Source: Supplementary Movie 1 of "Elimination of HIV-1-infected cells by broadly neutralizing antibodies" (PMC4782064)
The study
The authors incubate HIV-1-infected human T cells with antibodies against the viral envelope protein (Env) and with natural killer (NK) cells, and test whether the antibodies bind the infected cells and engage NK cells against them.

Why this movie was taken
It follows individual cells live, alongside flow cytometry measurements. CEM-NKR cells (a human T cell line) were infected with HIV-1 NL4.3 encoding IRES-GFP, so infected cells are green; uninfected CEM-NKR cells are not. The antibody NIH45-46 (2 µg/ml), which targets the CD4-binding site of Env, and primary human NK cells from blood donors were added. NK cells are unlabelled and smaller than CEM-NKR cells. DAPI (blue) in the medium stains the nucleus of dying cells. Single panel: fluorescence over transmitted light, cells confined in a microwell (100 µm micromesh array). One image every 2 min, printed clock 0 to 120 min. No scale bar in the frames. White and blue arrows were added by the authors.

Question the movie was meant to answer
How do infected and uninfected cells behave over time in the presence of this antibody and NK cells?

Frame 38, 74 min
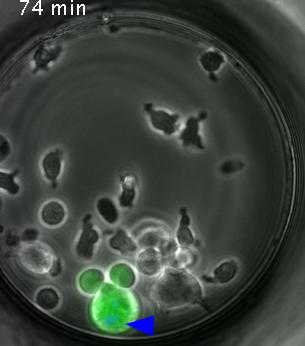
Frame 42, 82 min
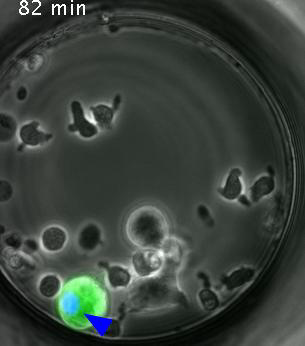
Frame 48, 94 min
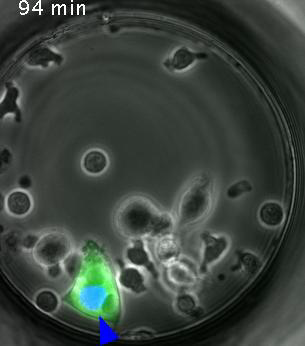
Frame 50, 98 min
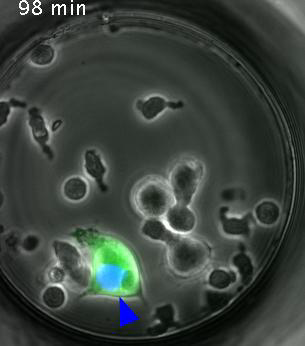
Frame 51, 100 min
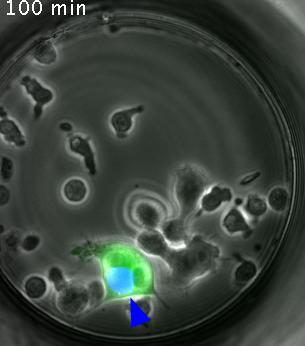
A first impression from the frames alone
GFP stays in the cell for about 48 min after DAPI enters. Frames: DAPI appears at 72 min and brightens, yet GFP looks strong to 120 min and the body neither swells nor bursts. Knowledge: an open lytic breach usually lets a soluble 27 kDa protein escape. Inference: the leak is very small, transient and resealed, or selective for small molecules, so DAPI positivity and lysis are separate states here. Display saturation could hide a moderate GFP loss. GFP-loss killing assays could under-report such cells.

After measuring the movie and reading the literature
Dying HIV-infected cell takes DAPI, keeps its GFP
In the one HIV-infected T cell filmed, a small DNA dye entered over about 25 minutes after natural killer cells touched it, yet most of its green fluorescent protein was still inside 48 minutes after the dye first appeared.

This rests on one infected cell in one movie. No control movie, size-graded tracer or death marker exists, so what follows separates what is seen from its untested cause.

The cell is touched by NK cells, blebs from 58 min and takes up DAPI from 72 min. DAPI rises slowly, with a time constant of about 12 min. GFP stays. The whole-cell signal is 0.91 of its earlier level at 112-120 min, and 0.65-0.70 in the last frame if up to half of the DAPI signal is assumed to spill into green. Away from the nucleus, where spill does not matter, the interior median is 115-135 before and 120-137 after, with no step. Comparing round stages at equal radial positions, GFP per unit path is 0.94-0.96 of its earlier value. The same interior measure picks up an artificial 25% loss.

Some measurements point the other way. The median over all non-nuclear pixels falls from 72-78 to 59-61, the total dips by 10% as the blebs vanish, and late clipping is heavy. A loss of 10-30% is therefore not excluded; a steep loss is.

The reader said the cell neither swells nor bursts. It does not burst, and its outline shrinks as blebs go, but the body alone enlarges slightly and later sheds debris.

NK-induced necrotic death in MCF7 cells empties a cytosolic reporter abruptly; this cell did not behave so. A small or selective passage is my preferred inference: caspase-opened pannexin channels pass up to about 1 kDa, and dyes enter apoptotic cells by different routes. The smooth nucleus argues against textbook apoptosis. Resealing remains possible; the DAPI plateau does not prove it. Immobilised GFP after death is also open.

The paper prints the green-and-blue cell at 78 and 120 min in Figure 1d without comment on GFP. Supplementary Figure 1 supports NK-dependent killing in bulk and does not test leakage. Its ADCC readout is loss of Gag-positive cells, so its conclusions do not depend on GFP.

That dye entry and loss of contents are separate is known; the nearest paper opened shows dye-selective entry. One study found lower GFP in PI-positive cells, and ADCC assays in related CEM-NKr cells read GFP loss at 2-3 h. What is left is the timing in one HIV-infected target. Whether such assays under-count kills is a question this movie raises but cannot answer. Following many DAPI-positive targets with graded dextrans and a late second dye would.

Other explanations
1. Transient wound that resealed (0.2). For: DAPI plateau by about 98 min. Against: DNA saturation or equilibrium gives the same plateau; DAPI rose for over 20 min. Untested.
2. GFP bound or precipitated in the dead cell (0.15). For: mobility not measured. Against: before DAPI it filled blebs like a soluble protein, which says nothing about afterwards.
3. Display artefact hiding a large loss (0.05). Against: interior steady, no ceiling, 25-50% spike-in losses detectable. A loss of 10-30% is not excluded.
4. Partial loss with the blebs at 74-80 min. For: the sum fell about 30k while blebs held 52-64k at 70-74 min. Against: later recovery of the sum and larger body suggest take-back. Compatible with the main claim.
5. Full lysis or necroptotic rupture (below 0.05). Against: in MCF7 that mode loses the cytosolic reporter abruptly.

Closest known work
Nearest: PMC8289853 (opened): during apoptosis-driven secondary necrosis, dyes enter selectively, so dye positivity is not one membrane state. Same principle; differs in Fas trigger, L929 cells, no protein retention.
PMC6100089 (opened in part): A549-GFP under chemicals; GFP kept in PI-negative apoptotic cells but lower in PI-positive cells. Our cell, dye-positive with GFP kept, departs from that.
PMC4869150 (opened in part): HIV ADCC in EGFP-CEM-NKr, killing read as GFP loss at 2-3 h. Same cell background; population endpoint.
PMC12090781 (opened in part): GFP-loss ADCC for HTLV-1 at 2 h, model of GFP release through pores.
PMC7806264 (opened in part): pannexin-1 size limit.
PMC8323222 (opened in part) and PMC8323262 (opened): NK killing modes; abrupt reporter loss in the necrotic mode.
PMC3171411 (opened in part): perforin delivering granzyme without PI entry.
PMC13357856 (opened in part): GFP-gated K562 with 7-AAD.
Left as new: the timing, DAPI in and most GFP retained for 48 min, in one HIV ADCC target.

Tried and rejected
Display saturation as cause of steady green: rejected for large losses. Bleaching: none progressive in 0-70 min. Green halo as leak signal: uninformative, escaped GFP would dilute. Spill of DAPI colour into green: not excluded, so handled by subtraction and nucleus-free measures. Overlay test: slope of g on R near zero early, -0.29 to -0.38 late, so late green may be under-read. PMC4496231: no passage on GFP.

